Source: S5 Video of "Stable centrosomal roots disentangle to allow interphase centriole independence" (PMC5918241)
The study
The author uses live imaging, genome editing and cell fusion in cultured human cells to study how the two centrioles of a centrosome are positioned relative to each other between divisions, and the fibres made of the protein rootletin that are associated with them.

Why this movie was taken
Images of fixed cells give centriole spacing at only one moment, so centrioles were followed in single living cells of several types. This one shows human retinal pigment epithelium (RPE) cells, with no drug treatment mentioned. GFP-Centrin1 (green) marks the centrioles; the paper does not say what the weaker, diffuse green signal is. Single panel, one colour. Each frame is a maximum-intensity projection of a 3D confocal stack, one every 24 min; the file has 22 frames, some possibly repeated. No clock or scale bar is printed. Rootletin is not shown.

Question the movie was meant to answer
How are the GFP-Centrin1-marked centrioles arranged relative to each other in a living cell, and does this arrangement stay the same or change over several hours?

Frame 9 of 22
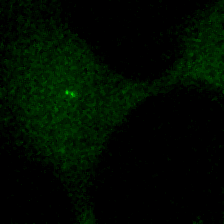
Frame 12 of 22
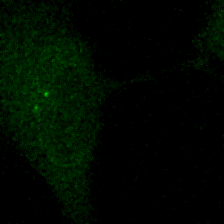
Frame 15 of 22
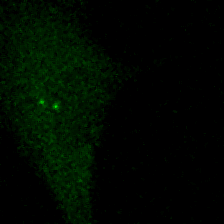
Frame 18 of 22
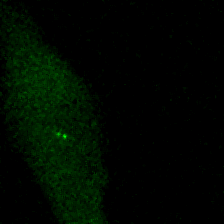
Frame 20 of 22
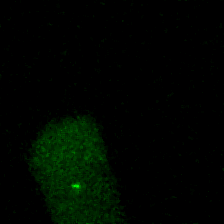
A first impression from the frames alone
Centriole spacing looks two-state: abrupt opening, a bounded wide plateau of about two hours, abrupt closing. Seen: the spots are close in frames 9-10. Spacing about doubles in one step (10 to 11), stays in a fairly narrow wide range through frame 16, more than halves in one step (16 to 17), and stays close through frame 20. Few intermediate values appear. Known: a linker containing rootletin usually keeps interphase centrioles close, and microtubules and motors also act on them. Inference: a passive elastic tether under changing force would be expected to give a continuum, whereas a plateau between two fast jumps suggests a linker that opens to a limiting length and re-forms, or a switch between two microtubule force balances. One cell and 24-minute sampling cannot prove two states. Tilt in depth could contribute, but hiding the wide spacing would need a steep tilt in every close frame from 17 to 20.

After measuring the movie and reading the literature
Centriole pair splits, then rejoins, as already reported
In one crawling human cell the two centrioles move from about 1 to 3-4 micrometres apart for about two hours and come back together, which is the temporary splitting the source paper already reports; a long-held 'wide' spacing was seen in only this one of five cells measured.

A centrosome contains two centrioles, usually kept within about a micrometre by rootletin fibres. The reader saw the pair in this RPE cell open suddenly, hold a wide spacing for two hours and shut suddenly, and proposed a linker with a limiting length or a switch of forces. Three decisive tests cannot be run on these files: true depth, rootletin in this cell, and perturbation. A fourth, whether the plateau recurs, came out against it.

The episode is real. Fits give 3-8 px in frames 3-10, 14.6-19.2 px in frames 11-16 and 4-8 px in frames 17-21; by the Fig 3D scale bar, roughly 0.6-1.6, 3.0-3.9 and 0.8-1.6 um. No value lies between 8 and 14.6 px. The two-step picture is overstated: spacing already climbs 3.3, 5.8, 7.9 px before the large step and tails off after the return, and within the wide phase it changes by 4.5 px between frames. Tilt alone would need 63-80 degrees in every close frame.

A simulated single elastic tether seldom makes such a record (0.1% of runs or fewer), so doubt about one passive tether has merit, though that test was chosen after seeing the data. A fixed wide length does not hold up. Splitting occurs in 5 of 5 GFP-Centrin1 cells, but a narrow wide phase of six frames in 1 of 5. The Cal51 mother has three steady frames; both its daughters and the HeLa cell wander. The stably cohered cell of S7 shows no split in the frames viewed.

The source paper reports the event: a pair splits and rejoins, often repeatedly, in RPE among others, and Fig 3D prints this movie. Roots are linked almost only below 1.5 um, and none is detected between split centrioles at high contrast. The stretched-linker idea was thus considered as 'Stable contact' and disfavoured. A loose upper limit also has a precedent: linker-less RPE1 centrosomes rarely pass 3.5 um, and nocodazole raises this to 8-9 um (PMC4441491).

My reading, about 78% likely, is ordinary reversible unlinking with loose confinement; linker state and microtubules are inferred. Against it, this cell's wide spacing is steadier than most simulated unlinked pairs and sits at or above that 3.5 um limit. What is left as new is one spacing-time trace. A preferred wide position is possible but unlikely (5%).

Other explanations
1) A stretched linker opened to a limiting length (the reader's first idea), about 5%. For: CV 0.10 in S5; three steady frames in the S3 mother. Against: no rootletin detected between split centrioles even at high contrast; the wide length varies 3.0-3.9 um here and more widely in the S3 daughters; the axis turns. The paper concedes undetected fine fibres. Untested in this cell.
2) A switch between two microtubule force balances without a change of linker, about 8%. For: microtubules position unlinked centrosomes. Against: linked wild-type RPE1 pairs mostly stay close even in 100 nM nocodazole. Cannot be separated here.
3) Projection tilt alone, about 3%: needs 63-80 deg in all close frames.
4) One passive elastic tether with chance clustering, about 4%: poor fit in simulation, but changing force was not modelled, and the gradual ramps in S5 and S3 are the kind of continuum it predicts.
5) Early-G1 centriole separation and mobility as a distinct programme, about 2%. For: a thin bridge to the neighbour is visible to about f14-16; PMC2893098 reports separation in 90% of dividing cells. Against: the pair was already close at f3-9 while the bridge was thicker. It may be the context of the best explanation; stage is not marked.

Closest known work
Nearest: PMC5918241 (source; opened): same movie, split and rejoin, linked/unlinked states. Left as new: only the S5 spacing-time trace and its roughly 2.4 h duration, one cell.
PMC4441491 Panic 2015 (opened): RPE1 wt 0.5-1.0 um live; C-Nap1 KO 'back and forth', mean 2 um, rarely >3.5 um; nocodazole frees them; separated wt centrosomes carry disconnected rootletin. Same: bounded separation in RPE1, linked/unlinked distinction. Differs: permanent linker loss, not a reversible split in one untreated cell.
PMC9595518 Mahen 2022 (opened at passages): transient cNap1 contacts and distance traces on seconds-to-minutes scale (S1 Fig F-G, not viewed). Differs: no hours-long wide state in the passages read.
PMC2893098 (opened at passages): centrin-labelled centriole separation and mobility around cytokinesis in HeLa, MCF 10A and mouse cells.
PMC9597181 review (opened at passages): linker and KIFC3/microtubule cohesion.
PMC8933627 (search abstract only, not opened): centrosome movement toward the bridge before abscission.

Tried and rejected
Repeated frames, saturation and tilt alone as causes of the jumps. Single-tether and log-AR simulations as a sufficient explanation. Mixture fits as proof of two states: too few, autocorrelated points. The S3 upper-daughter trace uses automatic peaks checked by eye on 16 frames; the S3 lower-daughter trace uses automatic peaks with a y cut-off and may pick the other daughter's spots in about f48-65. S6 and S7 red distances are automatic, with noise picks in S7, and not calibrated. S4 after f21 excluded (mitotic separation). S3 mother and S4 detections that picked noise or another cell were corrected by hand; single merged spots set to 0. Scales for S3 and S4 also rest on full-frame panels.

